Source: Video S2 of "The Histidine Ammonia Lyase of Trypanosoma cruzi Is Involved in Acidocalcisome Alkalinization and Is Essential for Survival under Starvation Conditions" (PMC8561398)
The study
T. cruzi, the agent of Chagas disease, has acidocalcisomes, acidic organelles that store polyphosphate and calcium. The authors study histidine ammonia lyase (HAL), an enzyme that makes ammonia from histidine, and ask where it is in the cell and whether its activity affects organelle pH.

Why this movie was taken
Companion movies add amino acids; this one adds an ammonium salt directly. Live epimastigotes on polylysine carry HAL fused to DsRed and pHluorin. pHluorin (green) is quenched at acidic pH (about 5.6 or below); DsRed (red) is insensitive to pH, so overlap looks yellow. Single panel, fluorescence over a transmitted-light (DIC) image, 63x objective, buffer with sucrose. Propionic acid is added at 30 s (20 mM sodium propionate) and NH4Cl at 1 min 30 s (23 mM). Recorded for about 5 min, played at 6 frames per second; no clock or scale bar is seen in the frames supplied. Liquid additions may move the cells or field.

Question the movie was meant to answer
Do the green and red signals of the reporter change after each addition, and if so, how, when and where in the cells?

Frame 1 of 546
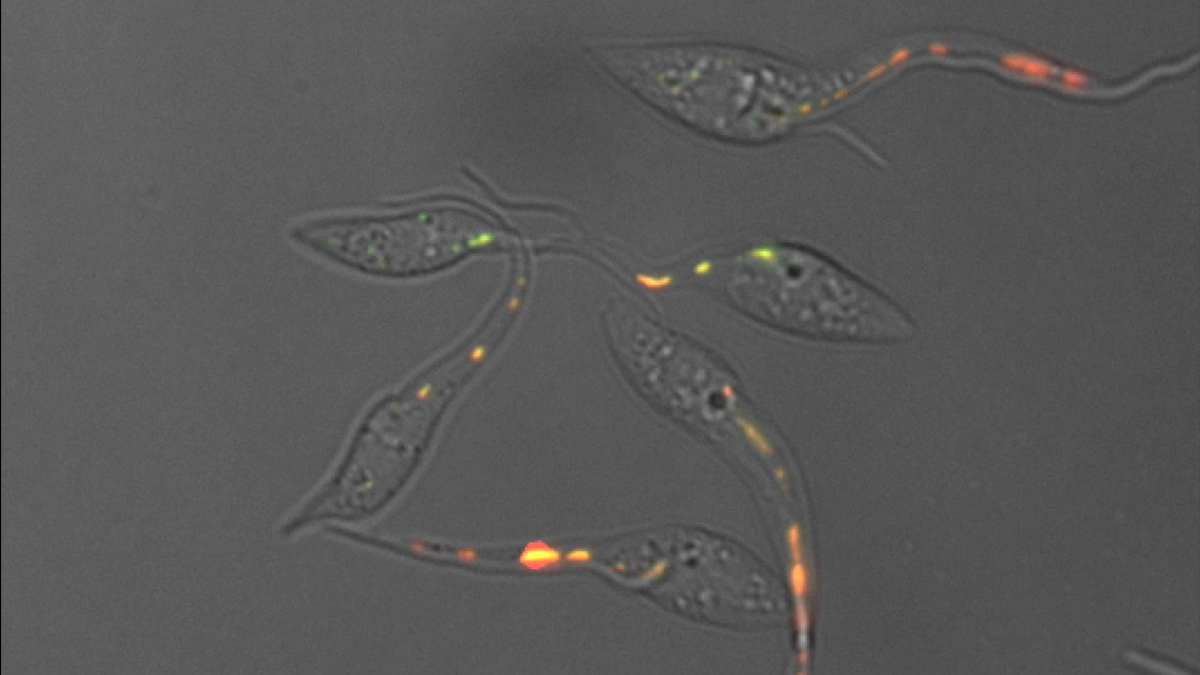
Several *T. cruzi* epimastigotes lie stuck to polylysine, each with a spindle-shaped body tapering toward a flagellum. Their HAL fusion sits in discrete spots and elongated bodies rather than diffusely in the cytosol, as expected for a reporter confined to organelles, probably acidocalcisomes, although the frame alone cannot identify them. In other work, proton pumps keep these stores acidic while they hold polyphosphate and calcium. DsRed marks where the fusion is, and pHluorin dims as its surroundings acidify, so their balance is a relative pH readout.

The experiment pushes that pH both ways. Uncharged propionic acid should cross membranes and release protons; NH3 from the ammonium salt should enter and bind protons, mimicking the ammonia HAL makes from histidine.

Before any addition, the compartments already differ. Most labelled bodies string along the slender flagellar end, with fainter spots in the cell body. In the uppermost cell DsRed dominates far along the flagellar end, suggesting pHluorin is quenched there, whereas two neighbours keep strong pHluorin near the flagellar base. Not every compartment is therefore fully quenched at rest. These differences may reflect pH, but uneven maturation of the two fluorophores or saturated signal in the brightest body could contribute, so change within each organelle will be the better evidence.

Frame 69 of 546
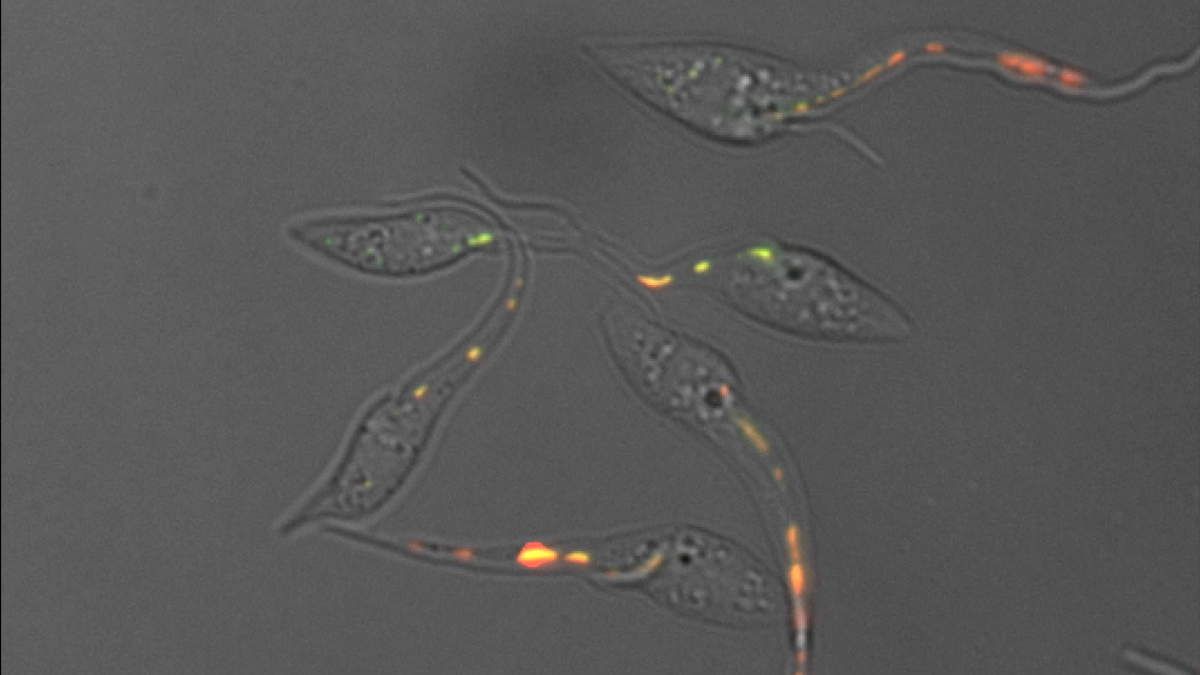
The labelled organelles show no pH response over this interval. Their pHluorin stays within a few percent, while DsRed fades by about a tenth across the cells in small, steady steps. DsRed should ignore pH, so this fading is probably bleaching, and it slowly tips the ratio toward pHluorin without any loss of acid. The movie holds each image for several frames and shows no clock, so neither addition can be placed by time. In the authors' companion movie, the same propionate step quenches most pHluorin within about two images; unchanged pHluorin here therefore suggests that the acid has not yet reached these cells.

A momentary loss of pHluorin crossed the uppermost and left-hand upper cells and the top of the right-hand cell, stopped at a straight edge through that cell, spared everything beyond it and fully recovered, so it is an acquisition dropout rather than acidification. It did unmask DsRed in the bodies dominated by pHluorin, showing that they carry both halves of the reporter.

The parasites remain alive: in the lowest cell the base of the flagellum repeatedly flexes, swinging the nearby labelled bodies, while the larger organelles farther along stay in place. That movement is probably flagellar beating, not organelle transport.

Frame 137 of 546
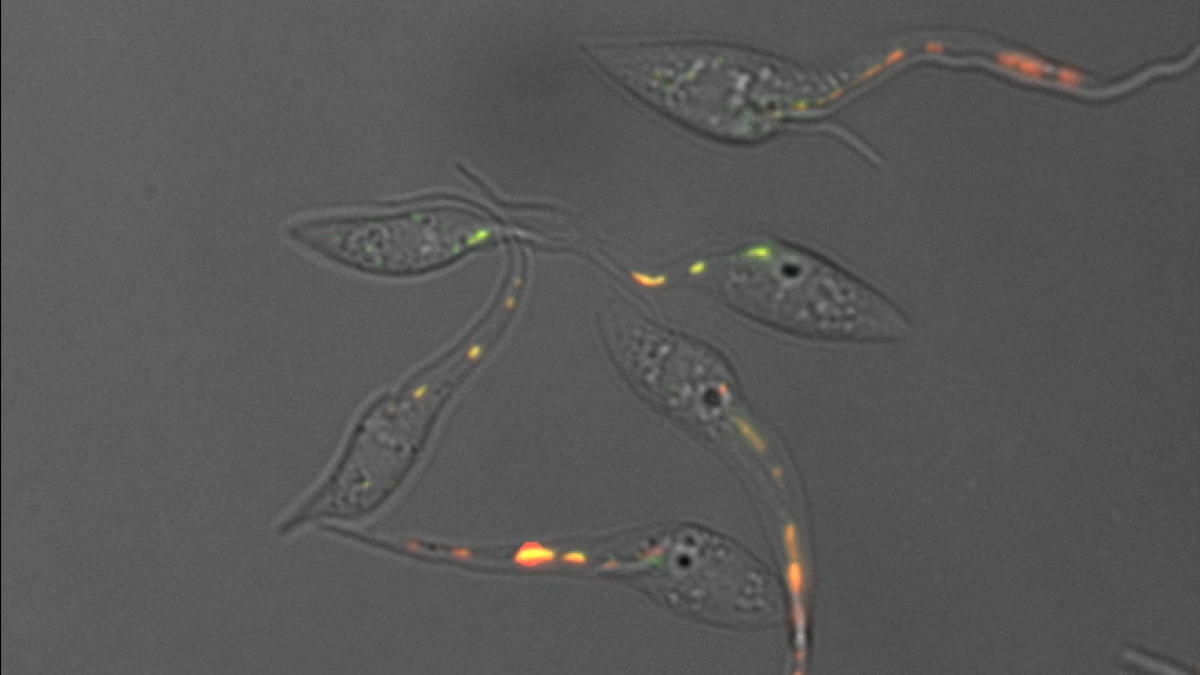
The labelled organelles still show no pH response: pHluorin is nearly unchanged, and DsRed fades by about another tenth, as continued bleaching would predict. The right-hand cell keeps strong pHluorin near its flagellar base, while DsRed still dominates far along the uppermost cell's flagellar end. Weak-acid entry should lower pHluorin most clearly in the bodies that start pHluorin-rich, and these are steady, so there is no sign that propionate is acting yet.

Two cells are meanwhile taking up fluid into a round inclusion near the flagellar base. In both the right-hand and the lowest cell this dark inclusion grows by roughly a third, while the central cell's larger one stays the same size. Its place and slow growth suggest a contractile vacuole filling; in other work on *T. cruzi* this vacuole collects water and discharges it into the flagellar pocket (PMC11287019).

The lowest cell keeps flexing its flagellar base. There pHluorin and DsRed now appear side by side, probably because the bodies moved between the two channel exposures, not because the reporter split or the pH changed.

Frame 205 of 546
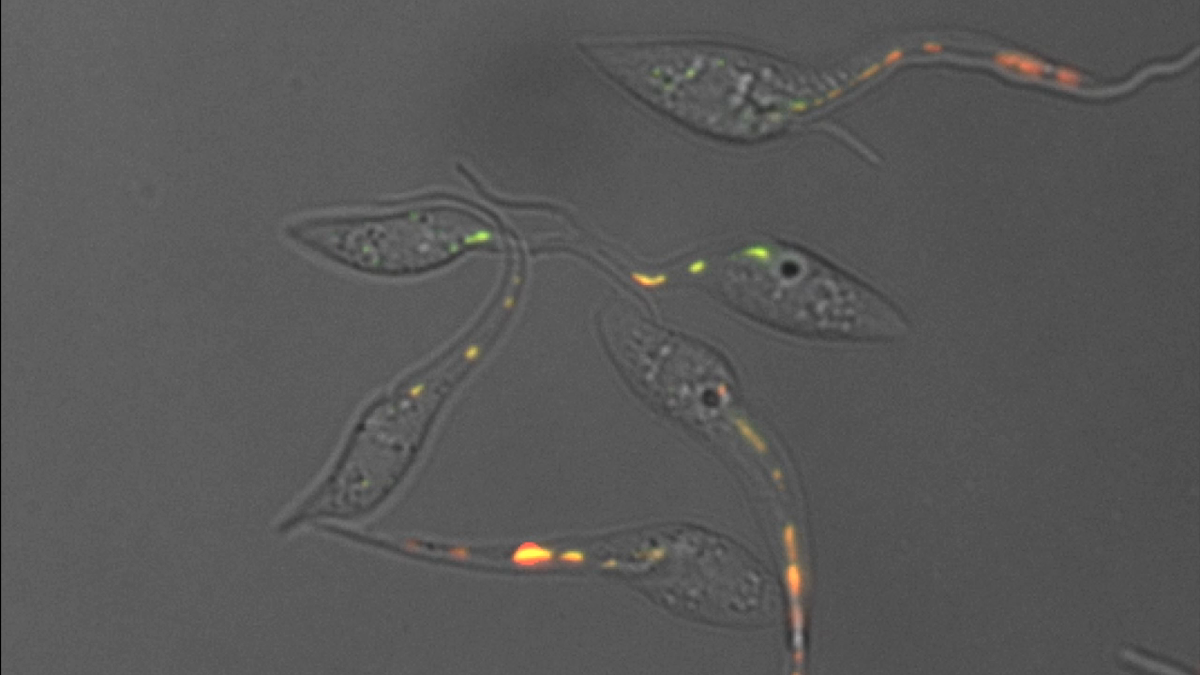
The lowest cell now appears to discharge its vacuole. Its dark, round inclusion reaches its largest size early in the interval, then shrinks over several successive images and is gone well before the end. The shrinkage is stepwise and continues through different positions of the beating flagellar base, so contractile-vacuole emptying is more likely than beating pushing it out of focus, although a tilt of the cell is not excluded. The right-hand cell's inclusion keeps growing slightly and the central cell's stays large, so the cells do not cycle together.

The labelled organelles show no pH response. pHluorin holds within a few percent while DsRed continues to fade, so the slightly richer pHluorin look of the left-hand cell and of the uppermost cell's small body spots comes mainly from lost DsRed. DsRed still dominates far along the uppermost cell's flagellar end, where quenched pHluorin has the most room to brighten.

The lowest cell's flagellar base bends strongly and partly straightens, carrying the small labelled bodies with it. Their pHluorin and DsRed overlap again, supporting motion between exposures as the cause of the earlier separation.

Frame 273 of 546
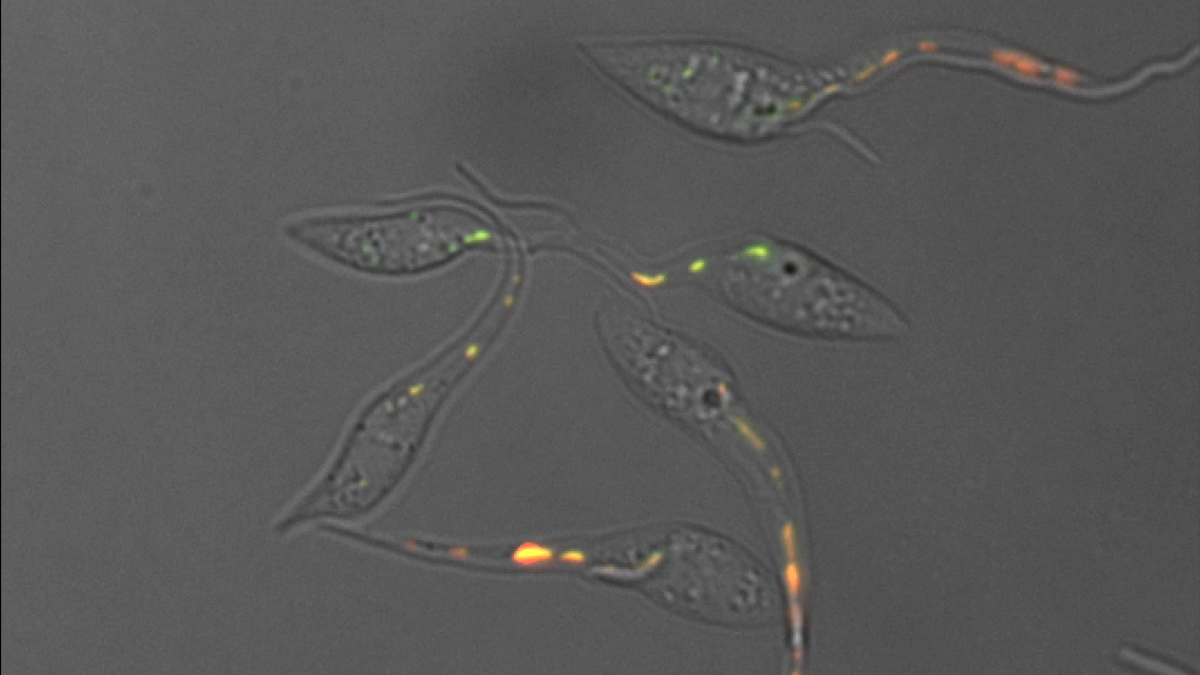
The right-hand cell's vacuole switches from filling to emptying. Its dark, round inclusion near the flagellar base stays large and still grows a little for most of the interval, then loses about a third of its area in one step and goes on shrinking, while the cell lies still and its reporter bodies stay sharp. The central cell keeps its inclusion unchanged, which argues against a general focus shift. This fits contractile-vacuole discharge and strengthens the same reading for the lowest cell, whose inclusion stays absent throughout; the small dark granules beside its flagellar base move with the beat and are separate structures.

The labelled organelles still show no pH response. pHluorin is level, DsRed fades a little further, probably by bleaching, and DsRed still dominates far along the uppermost cell's flagellar end. Steady proton pumping and leak would keep lumenal pH this constant; neither added compound has a visible effect so far.

The lowest cell's flagellar base keeps flexing and carrying its labelled bodies, so the parasite remains motile.

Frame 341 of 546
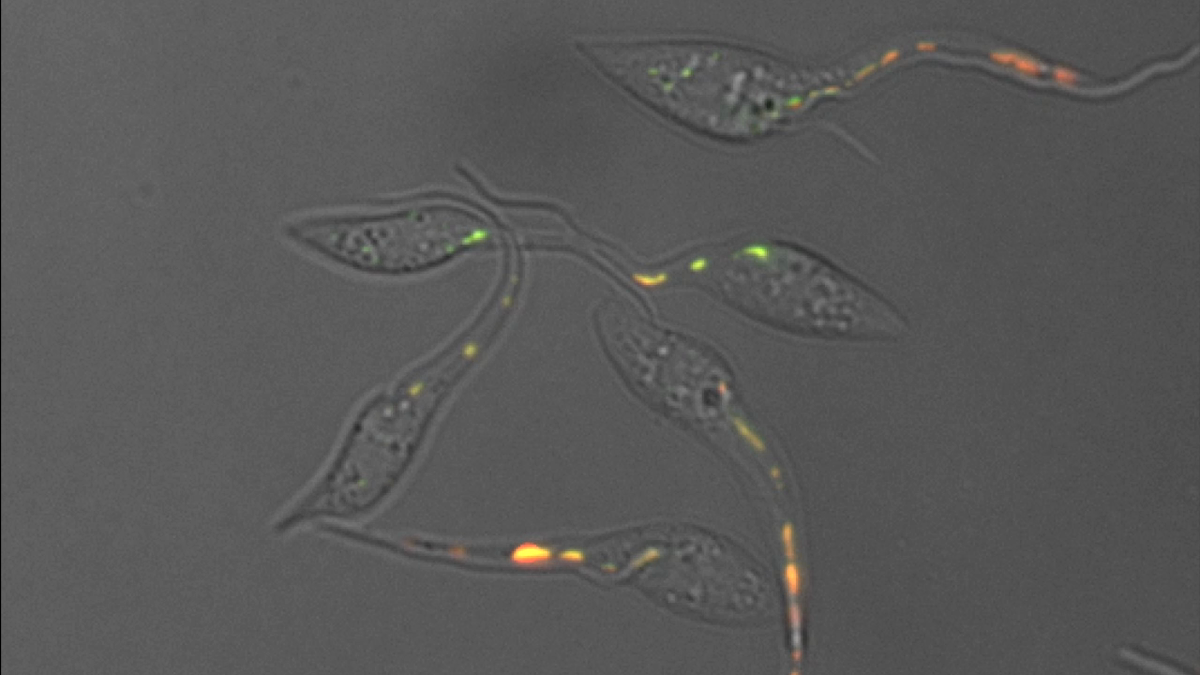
The right-hand cell's vacuole finishes emptying: its dark, round inclusion contracts image by image to a trace too faint to measure reliably. A small faint spot is visible again in the same place at the end, probably the first sign of refilling. The neighbouring central cell keeps its inclusion through the emptying, so a field-wide focus change does not explain it. How long discharge takes cannot be given, because the images carry no reliable clock.

The labelled organelles still show no pH response, with pHluorin level and DsRed slowly fading. In the last image many bodies brighten slightly, notably small ones in the uppermost cell, but pHluorin and DsRed rise together and the transmitted-light contrast changes too, so a small refocus is the likely cause rather than loss of acid. DsRed continues to dominate far along the uppermost cell's flagellar end.

The lowest cell's flagellar base keeps beating, and its pHluorin and DsRed separate and realign again, as expected from motion between exposures.

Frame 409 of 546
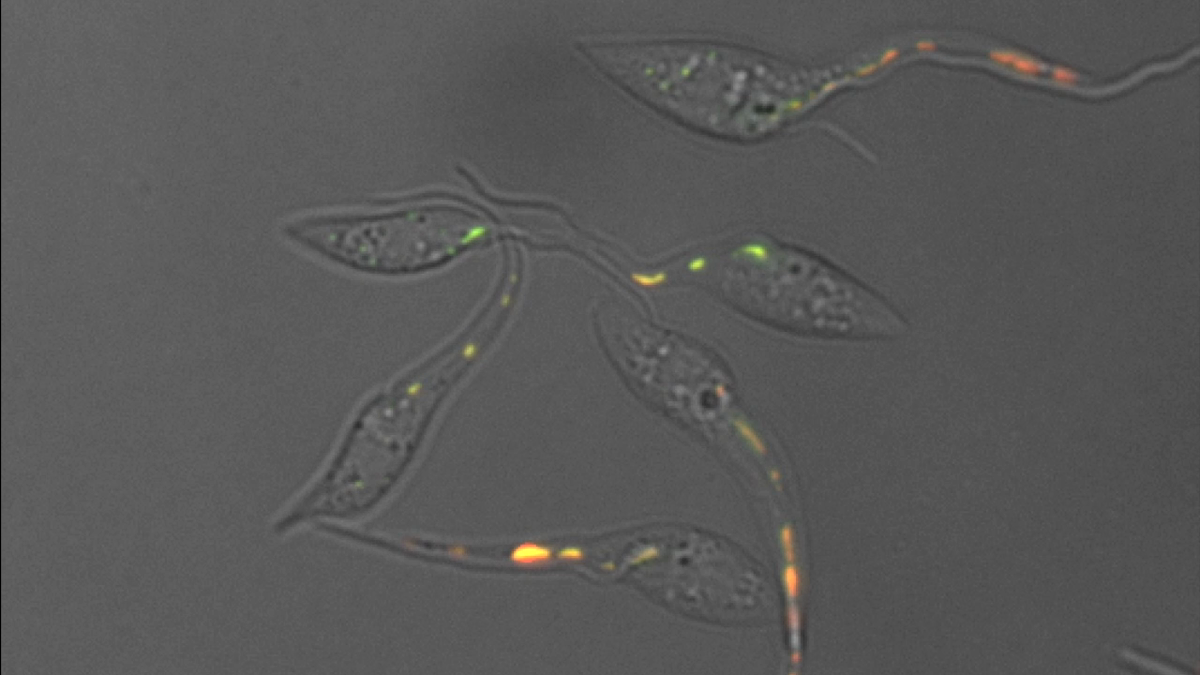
The vacuoles of two cells probably refill. In the right-hand cell a small dark, round inclusion returns where the earlier one emptied and darkens and widens gradually through the interval while the cell lies still; in the lowest cell a dark spot also regrows beside the flagellar base despite the beating. Filling, emptying and regrowth in one place fit a contractile-vacuole cycle better than simple focus drift. In other work on *T. cruzi*, acidocalcisomes fuse with the vacuole, delivering aquaporin and helping set up the osmotic gradient that draws in water (PMC11287019); no labelled body is seen joining it here.

The labelled organelles show no pH response. The slight brightening at the start of the interval stays for most of it without growing and then partly falls back, as a focus step would. DsRed goes on fading slowly and still dominates along the uppermost cell's flagellar end. The cells are probably still at rest, with proton pumping balancing leak.

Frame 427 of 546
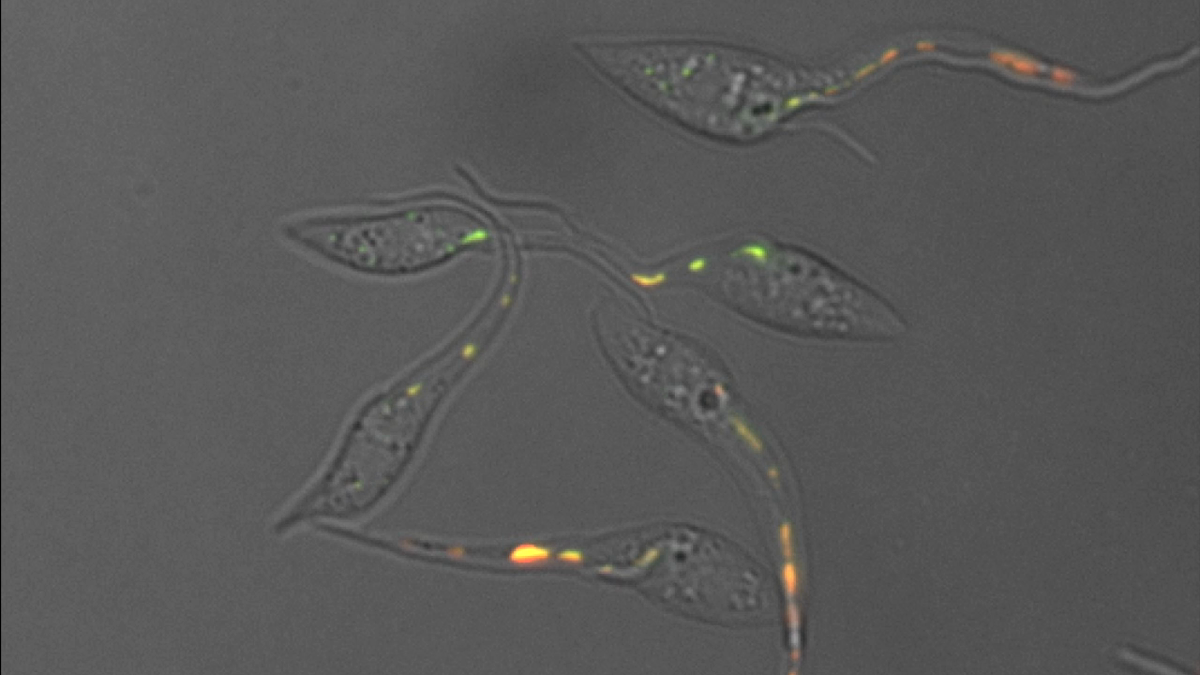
The labelled organelles still show no pH response: pHluorin changes by only a few percent, so steady proton pumping and lumenal buffering remain a reasonable explanation. DsRed dominates along the uppermost cell's flagellar end as before, though it is now well below its starting brightness in every cell while pHluorin has not fallen, as expected if DsRed alone has bleached. Some of the richer pHluorin look, including that of the small bodies near the uppermost cell's flagellar base, comes from this loss.

The lowest cell is still beating: the bodies at its flagellar base smear and their two signals separate, then sharpen and realign along a more steeply bent base. Recovery by the next image again fits motion between exposures rather than a pH swing.

That cell's dark spot persists through the bending and grows slightly, which modestly favours a vacuole refilling over a passing focus effect. The right-hand cell's inclusion stays small without clear growth, so any filling is slow, and its neighbour's remains large, so the cells are not cycling in step.

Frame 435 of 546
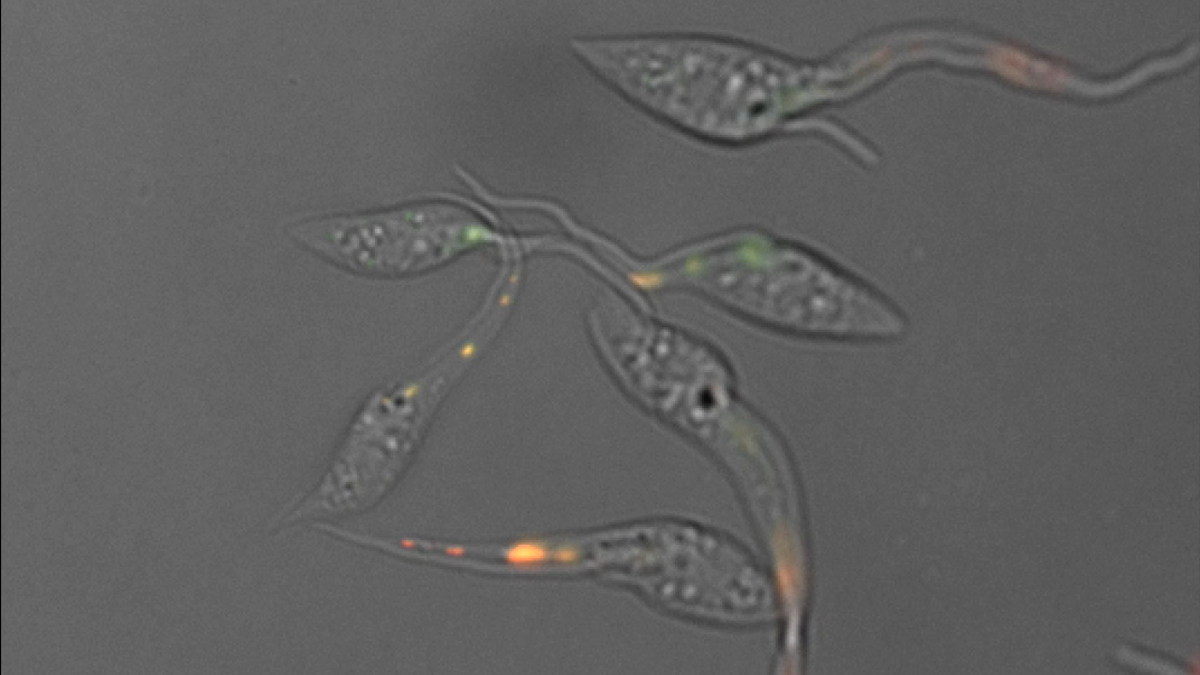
The parasites give only a weak pH signal here, because the focal plane has shifted. Labelled bodies in the right-hand, central and uppermost cells blur and lose both pHluorin and DsRed while their outlines thicken, whereas some far along the lowest cell's flagellar end sharpen. Lumenal acid would dim pHluorin but leave DsRed bright and sharp.

The bodies that stay sharp, in the left-hand lower cell, do turn toward DsRed: pHluorin falls by a tenth to a third while DsRed holds or rises. That could be the first acidification as propionic acid enters, because a focus jump of this kind often accompanies the addition of liquid. Different focus in the two channels could do the same, so the next sharp image must decide.

The dark spots in the right-hand and lowest cells vanish together with the refocus, one appears in the left-hand lower cell, and the central cell's looks blacker. These changes are optical and say nothing about vacuoles; the emptying and regrowth seen earlier, with reporter bodies sharp, remain better supported.

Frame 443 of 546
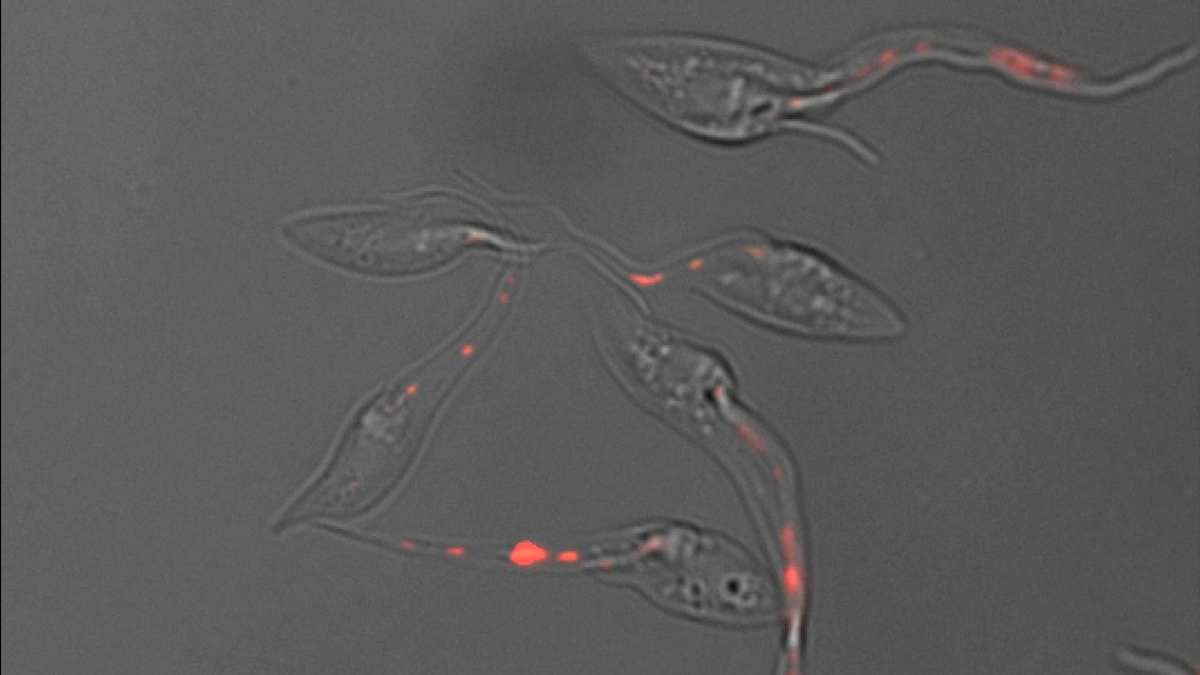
Nearly every labelled organelle now shows DsRed almost alone: their lumens have acidified. pHluorin drops to a few percent or less of its resting level in all the cells, even in bodies it dominated in the right-hand and left-hand upper parasites. DsRed stays in the same places at about its earlier total, so the organelles and the fusion persist. This is what happens if propionic acid enters and releases protons faster than pumping and buffering absorb them, pushing the lumen below pHluorin's working range. In the authors' companion movie, propionate gives the same near-total pHluorin loss within about two images, with DsRed little changed.

Refocusing also sharpened several cells, but focus cannot remove pHluorin from sharp bodies that keep DsRed. The earlier dropout affected only part of the field, whereas this loss spans all of it; persistence will settle the point. The mild turn toward DsRed in the preceding image may have been the start.

DsRed does dim by up to half in the most pHluorin-rich bodies, probably because some pHluorin signal leaks into its channel or because those bodies lie off focus. Changing dark inclusions follow refocusing and do not establish vacuole activity.

